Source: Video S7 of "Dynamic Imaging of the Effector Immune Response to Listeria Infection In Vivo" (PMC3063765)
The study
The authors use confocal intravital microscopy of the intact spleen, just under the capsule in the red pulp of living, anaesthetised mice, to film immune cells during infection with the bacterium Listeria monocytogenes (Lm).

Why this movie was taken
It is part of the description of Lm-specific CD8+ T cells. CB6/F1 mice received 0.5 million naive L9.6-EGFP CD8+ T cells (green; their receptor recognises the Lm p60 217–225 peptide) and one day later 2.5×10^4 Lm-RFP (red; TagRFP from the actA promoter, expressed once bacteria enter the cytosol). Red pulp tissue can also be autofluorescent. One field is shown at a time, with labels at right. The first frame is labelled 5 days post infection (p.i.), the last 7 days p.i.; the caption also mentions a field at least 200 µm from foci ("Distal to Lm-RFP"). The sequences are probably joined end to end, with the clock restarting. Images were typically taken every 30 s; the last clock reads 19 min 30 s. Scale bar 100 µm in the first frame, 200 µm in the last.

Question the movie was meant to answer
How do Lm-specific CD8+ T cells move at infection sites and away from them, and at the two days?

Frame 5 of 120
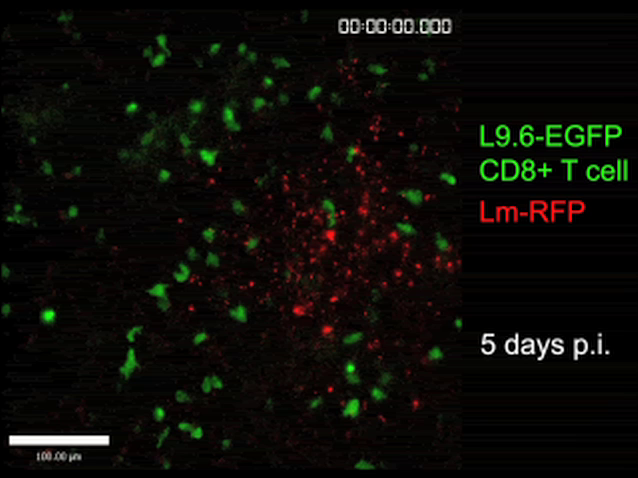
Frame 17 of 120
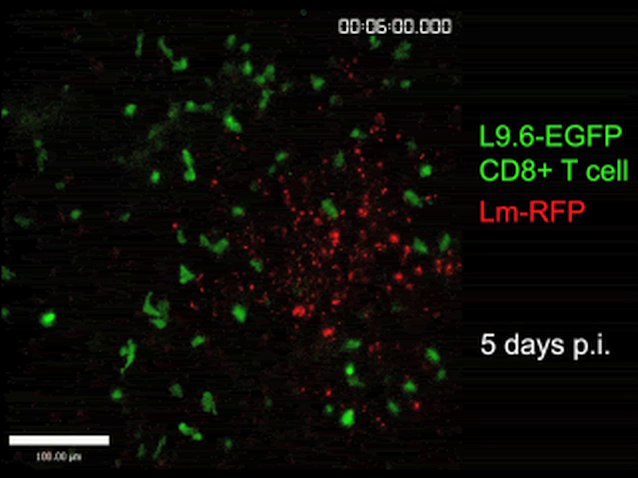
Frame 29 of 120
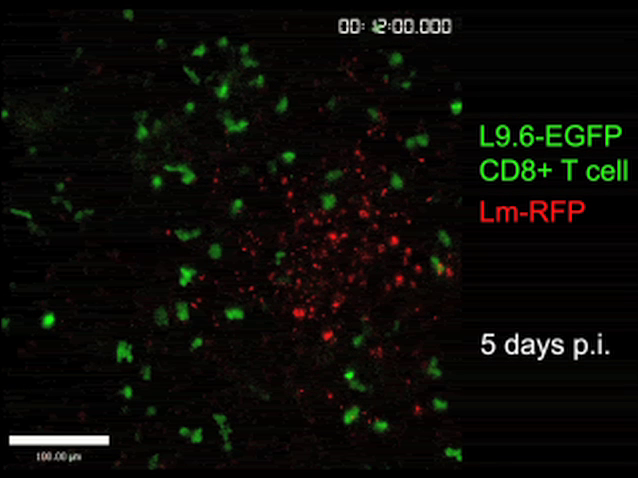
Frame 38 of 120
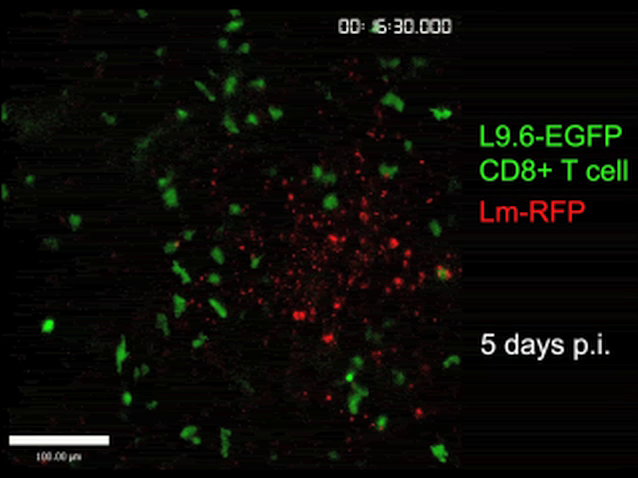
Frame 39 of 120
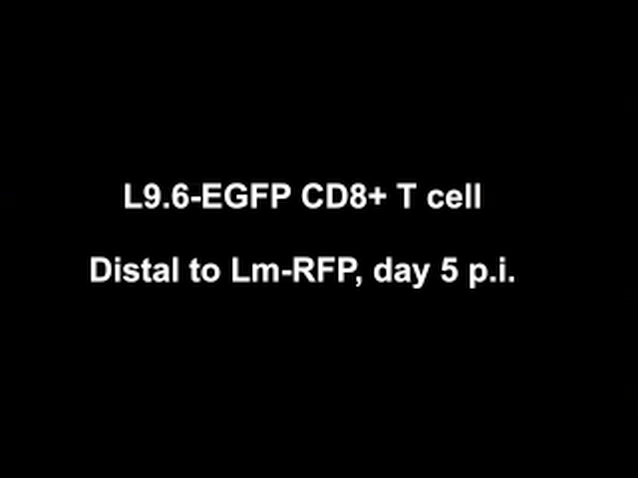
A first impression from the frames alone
An isolated Lm-RFP punctum drifts slowly, then changes course when a T cell overlaps it. Most Lm-RFP bodies in the core keep their pattern, but this lone punctum creeps outward over the first minutes. From about frame 31 it heads back in a different direction, roughly 15 µm in 3–4 min, while a T cell comes to overlap it. Bulk tissue drift is unlikely because the core stays put. The punctum may sit in a mobile infected cell that the T cell pulls or accompanies, or its signal may be carried on or in the T cell. T cell-assisted transport of bacteria, or trogocytosis of infected material, would be notable; two cells sharing a path by chance is also possible.

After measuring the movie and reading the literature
Lone bacterial spot turns before T-cell overlap
In one filmed event, a red Listeria spot at the edge of an infection site creeps outward beside a T cell, turns back and is then overlapped by that T cell, but the turn starts before clear overlap and the two then move in different directions, so an unseen moving infected cell is a likelier carrier than the T cell.

What cannot be tested comes first. The movie has no marker for the cell that holds the bacteria, no depth information, and ends during the overlap. Everything below rests on one event.

That event is real. In the day 5 focus most red signal shares a slow drift of about 6 µm. One isolated spot, followed in 34 of 34 frames, creeps about 15 µm outward, pauses, then turns and moves about 13 µm right and down. Its 5.28 µm move at the turn (frames 31-34) exceeds all 248 comparable displacements of fixed spots, and its red is far above GFP leak.

The suggestion that the T cell carries the bacteria is not favoured. The spot was bright and moving when the nearest T-cell edge was 25 µm away. Clear overlap begins only at frame 36, after the turn. During overlap the spot goes right while the T cell goes left (cosine -0.05 over frames 35-38), though both go down. Against this order, a dimmer threshold puts the T-cell edge 1 µm away at frame 33, so a thin process may already touch. Across the focus, 3 of 9 isolated spots with T-cell overlap moved more than 8 µm against 4 of 38 without, a small difference, including this spot, that leans towards a link.

The suggestion of an accompanied infected cell fares better. The T-cell edge stays 6-10 µm from the spot in 21 of 21 frames from 14 to 34; such sustained closeness occurs in 2.3% of random placements. A T cell engaged with an unlabelled, creeping infected cell would give this. The host cell is inferred.

In Video S9 one lone red body also goes about 18 µm out and 21 µm back. In frames 58-61 the nearest thresholded T-cell signal is 10-26 µm away, but blue signal is 5-7 µm away at frames 52-56 and 3 µm away at frame 62, so it supports self-movement only in part.

The paper shows Lm in DCs, MMCs and other cells (Figure 3), neutrophils with Lm, and T-cell contact with infected cells (Figures 6 and 8), but Figure 6 tracks only T cells. Elsewhere, CTLs meeting motile infected targets and CD4 T cells capturing Listeria are known. What remains new is one example; T-cell steering stays possible at about 7-10%.

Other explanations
1. T cell and punctum merely pass by chance, at different depths: 15%. For: 15% of random placements give at least 3 overlapping frames. Against: overlap in all of the last 3 frames in 2.3%, sustained closeness in 2.3%. The event was picked after the fact, so these are not clean p-values.
2. T cell pulls or steers the infected cell: 10%. For: closeness for about 10 min, both moving left over f5-22, a possible dim process touching at f33, shared downward motion. Against: opposite x motion, cosine -0.05 and -0.39 at overlap. Only 4 frames.
3. Bacterium or trogocytosed material on or in the T cell: 4%. Against: the red is bright and moving from f5, when the nearest T-cell edge is 25 µm away, and slips to the trailing edge. Uptake in f36-38 cannot be excluded.
4. Drift or identity swap: 1%.
5. Bleed-through: excluded.

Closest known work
Nearest: PMC3063765 (source, opened). Same: Lm in motile neutrophils at 2 h, Lm in MMCs at 48 h, T-cell contact with infected cells on day 5. New here: only one example of a day 5 punctum that moves, turns and meets a T cell.
PMC5958313 (opened, passages): in liver, L9.6 T cells did not penetrate foci or contact infected cells directly; the authors speculate that cells carry antigen away. Differs: organ, no moving punctum in the passages read.
PMC3923750 (opened, passages): in a 3D matrix CTLs engage motile HIV-infected targets, some of which keep moving while tethered or break away. Same: CTL meeting a moving infected target. Differs: in vitro, virus.
PMC5691066 (opened, passages): CD4 T cells capture Listeria from DCs. Nearest precedent for transfer; differs in T-cell type and in being mostly co-culture.
PMC2837408: search listing only, not opened.

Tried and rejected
Drift and bleed-through as causes. A link between T-cell overlap and motion across all puncta: 3 of 9 isolated puncta with green overlap moved over 8 µm against 4 of 38 without. This leans towards a link and against my reading, but is small, includes the target, and several top tracks looked faint or crowded; not conclusive. Step cosines of 0.13 (f5-26) and 0.01 (f31-38) used a centroid that at times joined two T cells; the clean version is a check. S4 and S10 linking was unreliable; S5 identities insecure.

